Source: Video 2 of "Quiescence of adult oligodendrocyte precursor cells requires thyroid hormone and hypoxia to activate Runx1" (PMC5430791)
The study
The authors purify oligodendrocyte precursor cells (OPCs) from the optic nerves of 7-day-old rats, culture them at low density with the mitogen PDGF, and test how oxygen concentration and thyroid hormone affect their division, shape and differentiation.

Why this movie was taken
It shows the cells grown in 1.5% O2 with thyroid hormone; a companion movie (Video 1) shows cells grown in 1.5% O2 without the hormone, as the control. Filming was on culture day 21. Single panel, differential interference contrast in grey, with no fluorescent marker. Images were taken every 15 min, stated to cover 24 h; the clock at lower right appears to be hours:minutes, and the usable frames supplied run from 00:00 to 11:00. No scale bar is visible. The match to Video 2 rests on the file caption and file order; the frames carry no treatment label.

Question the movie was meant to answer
What do the shape, movement and division of OPCs look like after three weeks in low oxygen with thyroid hormone?

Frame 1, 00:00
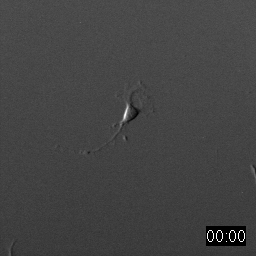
An oligodendrocyte precursor cell (OPC) is the migratory, dividing cell that gives rise to myelin-forming oligodendrocytes. PDGF, acting through its receptor PDGFRα, keeps it proliferating and motile. In earlier optic-nerve cultures at ordinary oxygen, thyroid hormone acting through its nuclear receptors prompted precursors, after a limited number of divisions, to leave the cycle and grow the highly branched arbor of an oligodendrocyte. Oxygen may feed into that decision, since low oxygen stabilises hypoxia-inducible factors that alter metabolism and gene expression. The experiment asks how cells behave when the hormone signal and 1.5% O2 have been combined for three weeks.

The central cell is polarised and simply shaped: a compact soma sends out one long, thin, beaded process, while the opposite side spreads a thin, ruffled-edged lamella, probably built by branched actin. That layout suits a migrating precursor, with the lamella as the likely front and the process trailing, though one frame cannot show direction. The cell lacks an oligodendrocyte's dense arbor and has not rounded up for mitosis. Its shape therefore favours a precursor state despite the hormone, but without a marker this is not proof. Neighbours barely enter the field, so contact is unlikely to be guiding it now.

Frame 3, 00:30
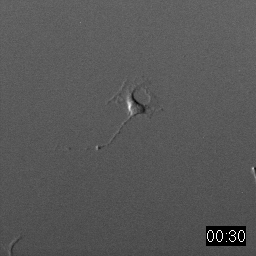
The precursor makes one short step toward its lamella and then holds, which supports the earlier guess that the lamella is the front. Its soma moves a little under half its own length, almost all of it by 00:15, and hardly at all in the next 15 minutes, although the lamella goes on widening into a fan with a taut, straight edge on one flank. So the margin keeps protruding after the body has stopped following. Actin polymerisation probably pushes that margin out while adhesions hold its corners. The soma changes from a compact wedge to a crescent around a thin, rounded area of the fan, so cytoplasm is probably flowing forward along one side.

Behind, the curved process straightens as if pulled taut. By 00:30 its thicker part ends in a swelling closer to the soma, with only a faint beaded strand beyond, consistent with a tail withdrawing while its tip remains attached. The swellings lay farther out at 00:15, so material may shuttle both ways rather than simply retract. No new branches form, and the cell does not round up to divide.

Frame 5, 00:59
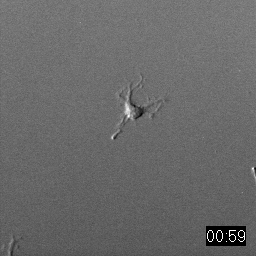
The precursor has let go at its rear and stopped advancing, and it is reorganising its front. The trailing process shortened slowly until 00:44, then quickly: by 00:59 the far beaded strand is gone and a short, thick, club-ended stump remains. Such an abrupt change suits release of the tip's adhesions, with actomyosin contraction and elastic recoil pulling membrane and cytoplasm inward.

The soma does not spring forward, as tail release often produces in migrating cells. It ends slightly back toward the tail and more compact, so the earlier forward advance was not sustained. The front has probably lost traction: the fan's straight flank disappears by 00:44, and the lamella then resolves into two ragged, forked arms around an open gap. Membrane probably withdrew between points that stayed attached, although new protrusion may contribute. Arms formed this quickly look more like a motile cell repolarising than an oligodendrocyte arbor developing, and keeping them argues against mitotic rounding.

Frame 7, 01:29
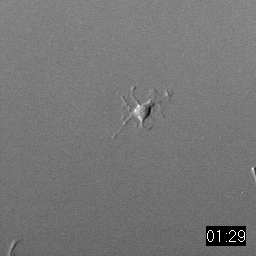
The precursor has become multipolar and is again moving its body toward the fan's old side, testing several directions rather than following one stable front. The soma hardly moves until 01:14, then shifts by roughly half its length by 01:29, so traction has probably returned on that side. The side arm there thins into a faint veil with a small thickened patch at its far end, perhaps a spot of fresh actin-driven ruffling or a still-attached remnant. The other arm shortens to a club-tipped process, and a new short process with a spread foot emerges from the underside.

The rear stump splits into looped strands, then thins to a straight strand as its cytoplasm drains, while its tip stays fixed. So the earlier release freed only the outer tail; the remaining tip is anchored and the strand is probably stretched as the soma leaves. More processes could hint at differentiation, but their turnover within 15 minutes fits exploratory motility better. A neighbour's tip also changes from forked to a single bend.

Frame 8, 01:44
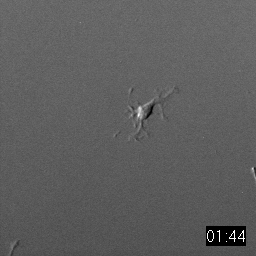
The precursor is pushing cytoplasm back into its side arm and underside process while giving up the rear and the older upper process. The soma barely moves, but it elongates into the side arm, which thickens from a faint veil into a continuous process reaching the former far patch. That patch was therefore probably a foothold the cell kept and reused, and the soma's stretch suggests it is now under tension along this axis. The underside process roughly doubles in length and splits into a spread, several-tipped foot, probably through new actin-driven protrusion.

The rear strand disappears within 15 minutes, leaving a small remnant near its old tip. The strand may have snapped, or its link may now be too thin to see; either way the tip was held firmly. The upper process also thins behind its club tip. The branching foot could resemble early arborisation, but gain on one side and loss on the other still fits a motile cell choosing between competing fronts.

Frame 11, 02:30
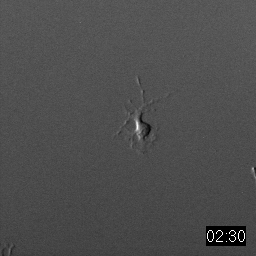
The precursor has chosen its underside as the new front and is moving its body that way, backing obliquely away from the side arm it had just filled. The underside foot spreads into a faint ruffled veil, probably an actin-driven lamella. By 02:30 the soma has advanced about one body length, with its bulk, probably including the nucleus, swinging into that veil beyond a narrow neck. Meanwhile the side arm drains to a beaded thread, so its foothold did not become the lasting front.

A thin strand again joins the soma to the rear remnant by 02:00, at the same tip, so snapping now looks less likely than a hidden tether refilling, although regrowth is possible. A new process also lengthens away from the side arm's base, opposite the direction of travel. It begins as real outgrowth, but later straightening probably reflects the departing soma pulling on it.

The cell thus looks branched largely because it is leaving attached processes behind, which still favours motility over stable arborisation.

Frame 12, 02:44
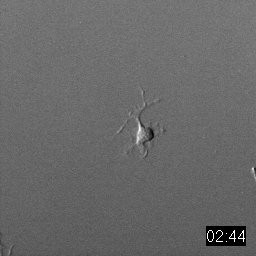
The precursor keeps moving toward its underside and is now turning the region behind it into a tail. The soma advances about a third of its length, and the broad neck of 02:30 is drawn out into a slender stem as its cytoplasm probably flows forward. Two older processes now join the end of that stem as a Y. Both shorten from their tips, so this fork comes from the cell body leaving and dragging old processes together, not from new branching. The third strand, on the other flank, barely moves and links only faintly to the stem, so its adhesions probably still hold.

At the front, the veil gains little ground and gathers into a curved ridge, probably a ruffle or a folding edge, with small footholds spread to either side. Traction there is probably uneven, yet enough for the soma to keep moving. The soma is more compact, but its attached front and tail argue against mitotic rounding.

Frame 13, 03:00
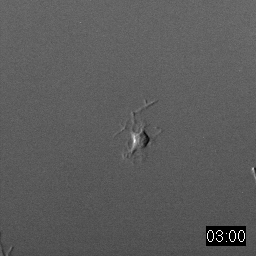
The precursor is turning its advance toward one of the two footholds it had spread at the front. The soma shifts obliquely by about a third of its length, and a tapered process now reaches the foothold on that side. The curved ridge is gone, leaving a faint ragged veil, so the ridge was probably a transient ruffle. The opposite foothold persists as a thin loop.

Behind, the tail is being remodelled under tension. One arm of the Y shrinks to a stub, while the other keeps its tip nearly in place and becomes a straight strand, probably because that tip still adheres. The stem swings sideways and bends sharply close to where the third strand's inner end had been, so a local adhesion or pull from that strand may hold the corner. The third strand itself thins and shortens. The soma's rear edge also arches between two thin strands, probably as membrane withdraws between attachments.

Losing a branch this quickly again argues against stable arborisation, and the soma remains spread rather than rounding for mitosis.

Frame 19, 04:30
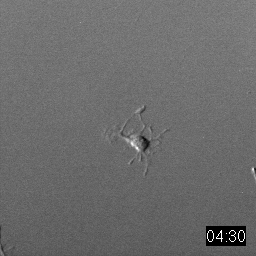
The precursor's advance toward its underside stalls, and the cell becomes multipolar again, with its former tail side now competing as a front. The soma moves on by less than one body length until about 03:44, then reverses; by 04:30 it has given back most of that gain and shifted toward the old third strand. The turn inferred at 03:00 was therefore not sustained.

The underside veil resolves into several thin, separate processes, probably because membrane withdrew between adhesions, although the longest one also extends. On the opposite flank from the third strand, a process lengthens until 04:15, then thins and shortens slightly.

Near the third strand's site, a thick stalk links the soma to a junction by 04:15, and a ruffled veil lies beyond it by 04:30. Retained adhesions there probably provide traction, with actin assembly rebuilding a front. The rear process shortens to a club held by two strands.

This is the cell's most branched shape so far, so early differentiation stays possible, but rapid turnover still favours exploration.

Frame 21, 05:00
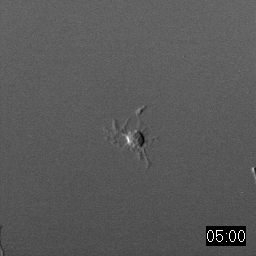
The precursor is pulling its cytoplasm into a rounder, more compact soma and letting most of its processes thin or retract. The soma shifts by about a third of its length toward the veil near the old third strand, almost entirely by 04:45, then nearly stops, so the new front gave only brief traction. The stalk there first lengthens past its junction; by 05:00 its inner part has thinned, leaving a short rod among fine, ragged projections. Actin-driven protrusion probably continues at that edge without filling a stable process.

Elsewhere, the short underside process with the spread tip is gone by 04:45, and the process on the opposite flank breaks into faint remnants by 05:00. The longest underside process persists, slightly shorter. The rear club holds its place as its strands fade, so its adhesions outlast its cytoplasmic supply.

This loss weakens the case for arborisation. Rising cortical tension could explain the rounding, as in a motile pause or early mitotic entry; no chromosomes or cleavage furrow are visible to decide.

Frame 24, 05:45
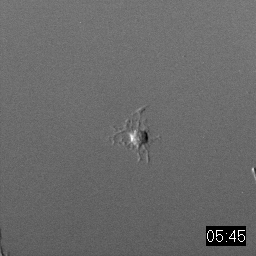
The precursor is holding its soma nearly in place while short processes around it extend, retract and regrow. The soma shifts unevenly by about a quarter of its length, away from the ragged edge near the old third strand. That edge draws in and loses its rod, keeping only a thin forked process, so its traction has probably failed.

On the opposite flank, the faint remnants give way to a continuous process by 05:30, which shrinks to a faint stub by 05:45. Such rapid reversal fits actin-driven probing without lasting adhesion. The longest underside process also lengthens until 05:15, then shortens, while a second one grows beside it.

The rear club stretches into a tapered bar and its strand thickens, so cytoplasm is probably flowing back to a retained foothold.

The soma stays compact but well attached, without a furrow. Renewed process growth favours a motile pause over mitotic entry, without ruling it out. The cell is multipolar again, but its branches remain too short-lived to indicate a stable arbor.

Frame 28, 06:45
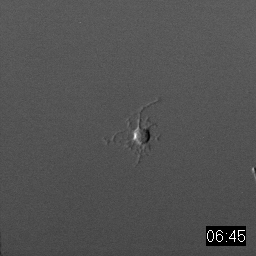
The precursor is holding its position with a compact, smoother-edged soma while one rear process becomes dominant. That process changes late: its bar-like end persists until 06:15, the tip is forked by 06:30, and by 06:45 one arm has extended into a long, bent process. Actin-driven extension probably selected that arm, with microtubules possibly stabilising it. The soma leans briefly toward it at 06:15 but barely follows, so this may be exploration, or the first step in repolarising.

Elsewhere the cell keeps only fine, short-lived processes. The two on the underside shrink into a fringe by 06:15, then one regrows. New projections appear beside the rear process, while the thin ones near the old third strand persist.

The compact shape fits a motile pause better than mitosis. Precursors in brain slices can divide while keeping their branches (PMC3747365). In the hormone-free companion movie, however, two cells that divide draw in their visible processes, become smooth balls and form daughters within 45 minutes. This cell has stayed compact for about two hours with its processes still turning over. There is no furrow, and no dense arbor either.

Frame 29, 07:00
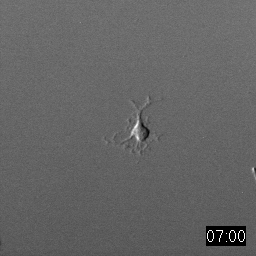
The precursor is ending its rounded pause and repolarising toward the rear process. Within 15 minutes the soma changes from nearly round to a teardrop that tapers into a thicker process base, as cytoplasm probably flows that way. The soma itself moves only about a quarter of its length, so shape change leads and real translocation has not yet followed.

The long arm loses its outer part to a faint thread, but its inner part, ending in a small swelling, is still the longer and thicker branch. A shorter arm reappears on the other side of the fork. Two competing tips at the end of a leading process are common in migrating neural cells, and the cell may be testing both directions with a bias toward the older arm. On one flank a new process also extends toward older, thin remnants, while the longest underside process thins to traces beyond a looped fringe.

Loss of rounding weakens the case for mitotic entry. The fork is too new to count as a stable arbor.

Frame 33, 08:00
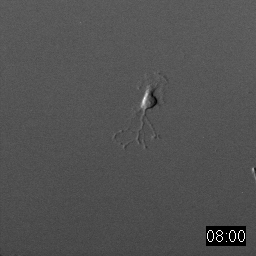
The precursor has committed to its former rear process as the new front, and real translocation now follows the repolarisation seen at 07:00. The soma advances fairly steadily, covering nearly two of its own lengths in an hour. The fork resolves as the shorter, newer arm breaks into faint traces by 07:15, while the older arm's side broadens into a ruffle-tipped leading process. By 08:00 the soma has caught up with its leading process, which is shorter and edged by a ragged, faint fan, probably an actin-rich lamella supplying traction.

Behind, several underside tips stay nearly fixed while their shafts lengthen into long, thin strands, then gather onto a common stem by 08:00. Persistent adhesions probably hold the tips as the soma pulls away. This branched tail is therefore mostly left by movement, not a growing oligodendrocyte arbor. Sustained migration further weakens the case for mitotic entry.

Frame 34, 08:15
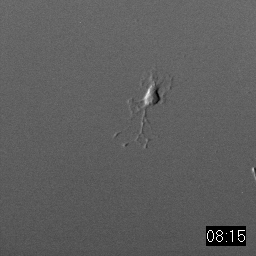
The precursor is slowing its advance while it opens a second protrusive zone on its rear flank. The soma moves on by about a third of its length, against nearly half a length per 15 minutes over the previous hour, so it has eased rather than stopped. The front fan persists but becomes more ragged, with a small central projection and separate edges on either side, so actin assembly there is probably patchy.

Beside the tail's base, a thin veil with a ruffled outer edge has spread within 15 minutes. This is probably a new lamella that could compete with the front and divert traction.

The tail is draining: its side strands fade and its stem thins, yet several tips stay in place as small thickened remnants. Adhesions there probably outlast the cytoplasmic supply, as with earlier tails; the links may be broken or just too thin to see. Losing these branches so soon supports the view that they were left by movement rather than forming a stable arbor.

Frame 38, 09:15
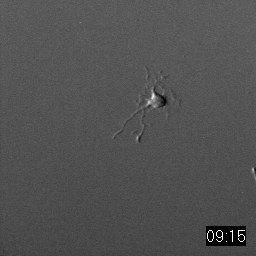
The precursor's advance has stalled, and the cell is multipolar again, redistributing cytoplasm between its old tail and a newly active flank. The soma barely moves until 08:45, then drifts by a little under half its length sideways and slightly back, becoming rounder. The front fan resolves into forked arms by 08:45; by 09:15 they are a short hook with detached-looking traces beyond, so traction there has probably failed. On the flank the soma drifts toward, a thin process at 08:45 gives way to faint, ragged veils, probably actin-driven probing.

The rear-flank veil did not become a rival front, as suggested earlier. It narrows by 08:30 into a kinked strand reaching an old tail remnant, then straightens and thickens while that tip stays nearly fixed. Cytoplasm probably refilled a hidden tether, though regrowth is possible, and tension could straighten it. The other tail loses one arm of its fork, briefly extends, then shortens to a club. This reuse of old footholds still favours motility over stable arborisation.

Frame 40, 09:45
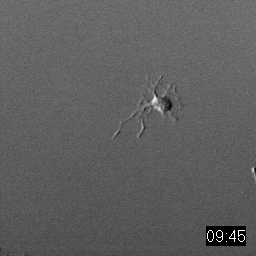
The precursor is drifting farther toward its ragged flank while rebuilding fine processes around most of its circumference. The soma moves about a third of its length and looks nearly round at 09:30. By 09:45 a rounded, granular bulge, probably containing the nucleus, sits on the active side, with smoother cytoplasm toward the old processes. The veils there resolve into a fringe of short, thin projections, consistent with actin-driven probing at a margin held by scattered adhesions.

The hooked process at the former front forks by 09:30, then one side becomes a thicker, longer arm reaching near the old traces. Its traction may therefore not have failed completely, as suggested at 09:15. Both tail tips stay nearly fixed, though one loses its club and the longer tail bends sharply, so local adhesions probably keep it from straightening.

The more radial shape could be early arborisation, but the new processes are too recent to show stability. The brief rounding does not look mitotic: the long tails never draw in, whereas dividing cells in the hormone-free companion movie lose theirs, and the soma is lengthening again by 09:45.

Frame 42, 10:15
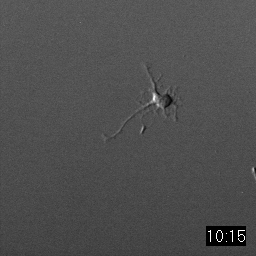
The precursor is simplifying from a radial shape to two main processes, both growing from the side of the soma opposite the bulge that probably holds the nucleus. The soma shifts by only about a quarter of its length, so remodelling leads and translocation has not followed.

Most growth comes after 10:00. At the former front, a straight, thicker process extends by more than a soma length along a new heading, while the arm that had dominated shrinks to a side twig; cytoplasm was probably rerouted into the new arm. The longer tail, whose tip was still fixed at 10:00, loses its sharp bend and advances to a small spread foot, probably actin-driven. It is therefore no longer just a passive remnant of movement, as earlier notes implied.

The second tail drains to a rod on barely visible threads, displaced slightly toward the soma, so its adhesion may be slipping. The fringe by the nucleus persists as fine projections, one now longer. This selective pruning weakens the case for early arborisation, and mitotic rounding has not continued.

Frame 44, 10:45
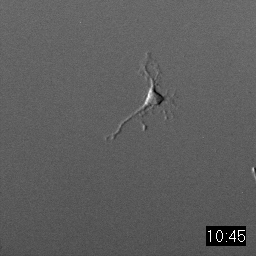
The precursor is drawing its cell body into line with its two main processes, turning into a more bipolar cell with a competing front at one end. The soma moves away from the fringe through the whole interval, by roughly half its length, and more of that comes before 10:30 than after. The bulge that probably holds the nucleus is smaller by 10:30 and has merged into a smooth triangular body by 10:45. Actomyosin contraction behind the nucleus and pull along the two processes could both drive this. The fringe stays behind as faint, broken traces, so its adhesions probably outlast its cytoplasm.

The process at the former front gains a little length, but it opens into two thin, ragged arms enclosing a gap, probably actin-driven margins around a very thin lamella. The longer tail thickens at its base and straightens while its tip draws back slightly, so the growth seen at 10:15 was not sustained and this process is now probably under tension. The second tail's rod again shifts only slightly toward the soma.

Fewer stable branches and a tapered soma argue against arborisation and mitotic rounding at this moment.

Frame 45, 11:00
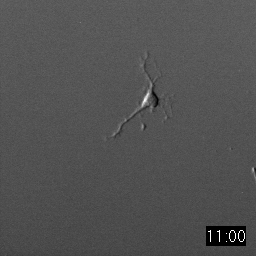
The precursor is settling further into a bipolar shape, holding two main processes while it lets weaker protrusions go. The soma moves about a quarter of its length away from the old fringe, about the pace it has kept since 10:15. Its pointed corner rounds off, probably as cortical tension draws in membrane once held by the fringe's adhesions. A few thin strands remain there, apparently cut off from the cell or linked too finely to see.

At the former front, the ragged margins clear into one slender, fork-tipped arm, while the other shrinks to a short twig with faint traces beyond. The possible thin lamella of 10:45 therefore did not become a broad front. The winning arm's tip barely advances, so this is selection more than growth. The longer tail also keeps its tip nearly fixed, and opposing pulls may limit movement.

Over these 11 hours this one cell neither divides nor keeps a dense arbor, which favours a motile precursor despite the hormone. The missing division means little by itself: in another study of rat optic-nerve precursors with PDGF, one cycle averaged about 28 h with thyroid hormone and 22 h without (PMC1481529). The companion movie shares the same 1.5% O2, so it bears on the hormone; showing an oxygen effect would need cells at higher oxygen.

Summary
PDGF keeps OPCs dividing and motile. In earlier optic-nerve cultures at ordinary oxygen, thyroid hormone pushed them to stop dividing and grow a branched arbor. Here one presumed OPC, which the caption calls adult-like, moves by spreading a thin, probably actin-driven front, gaining traction and pulling its soma forward, while adherent tips behind are drawn into tails. It begins polarised and takes one short step (00:15), releases its far tail by 00:59, becomes multipolar (01:29), then advances on a new heading from 01:44 to 03:44 before partly reversing (04:30). The soma then holds its place, compact, while short processes turn over (05:00–06:45), repolarises at 07:00 and travels nearly two soma lengths along its former rear process by 08:00. It stalls again, rounds briefly near 09:30, and prunes to a bipolar shape by 11:00. The file continues to 24:00: the soma stays within about one length of its 11:00 position and the cell becomes multipolar, with some processes now lasting for hours. Repeated competition between fronts, probably tied to where adhesions hold, explains these changes best. No division or dense arbor appears in 24 h.

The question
Largely answered for one cell. Its shape changes between polarised (00:00, 02:30, 08:15), compact and multipolar (05:45), bipolar (11:00) and multipolar again by the end. Movement is intermittent, with changes of heading, reversals and two main runs (01:44–03:44 and 07:00–08:00), then little after 11:00. The cell does not divide. In the companion movie, at the same 1.5% O2 without hormone, cells are often bipolar, though some are multipolar, and at least two divisions occur in view (daughters at 08:30 and 17:15). Those cells lose their visible processes, become balls and form daughters within 45 minutes; this cell never does, so its compact phases were probably pauses. The contrast fits slower division with hormone but cannot prove it: another study found mean cycles of about 28 h with hormone and 22 h without (PMC1481529), so one undivided cell in 24 h shows neither slowing nor exit. Its simple, changeable form favours a precursor, without marker proof. Neither movie varies oxygen.

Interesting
First, the soma goes about two and a half of its lengths from its start by 03:44, yet is only about one and a half away at 11:00 and about one at 24:00. The cell may move with low persistence, or adhesion may confine it. I am confident of the small displacement, but not its cause. Tracking many cells, with and without hormone and at both oxygen levels, would test this.

Second, tips outlast their shafts, and some strands thicken again to the same site (01:44, 02:00, 08:30). The spot that held the trailing tip from 00:59 to 02:30 again holds a tip from 08:00, with a brief excursion beyond it near 10:15, and still does at 24:00. Old adhesions may work as reusable footholds, or that patch of coating may simply be stickier. The return to one spot is clear; continuous tethers are uncertain. Membrane and paxillin reporters, with integrin blocking, could test it.

Third, a former rear process becomes the front after a compact pause (06:45–08:00). Pauses may reset polarity, or this may be chance. The reversal is clear, but its meaning is tentative. Imaging actin, microtubules and the centrosome, with brief inhibition of myosin or Rac, would show what leads.

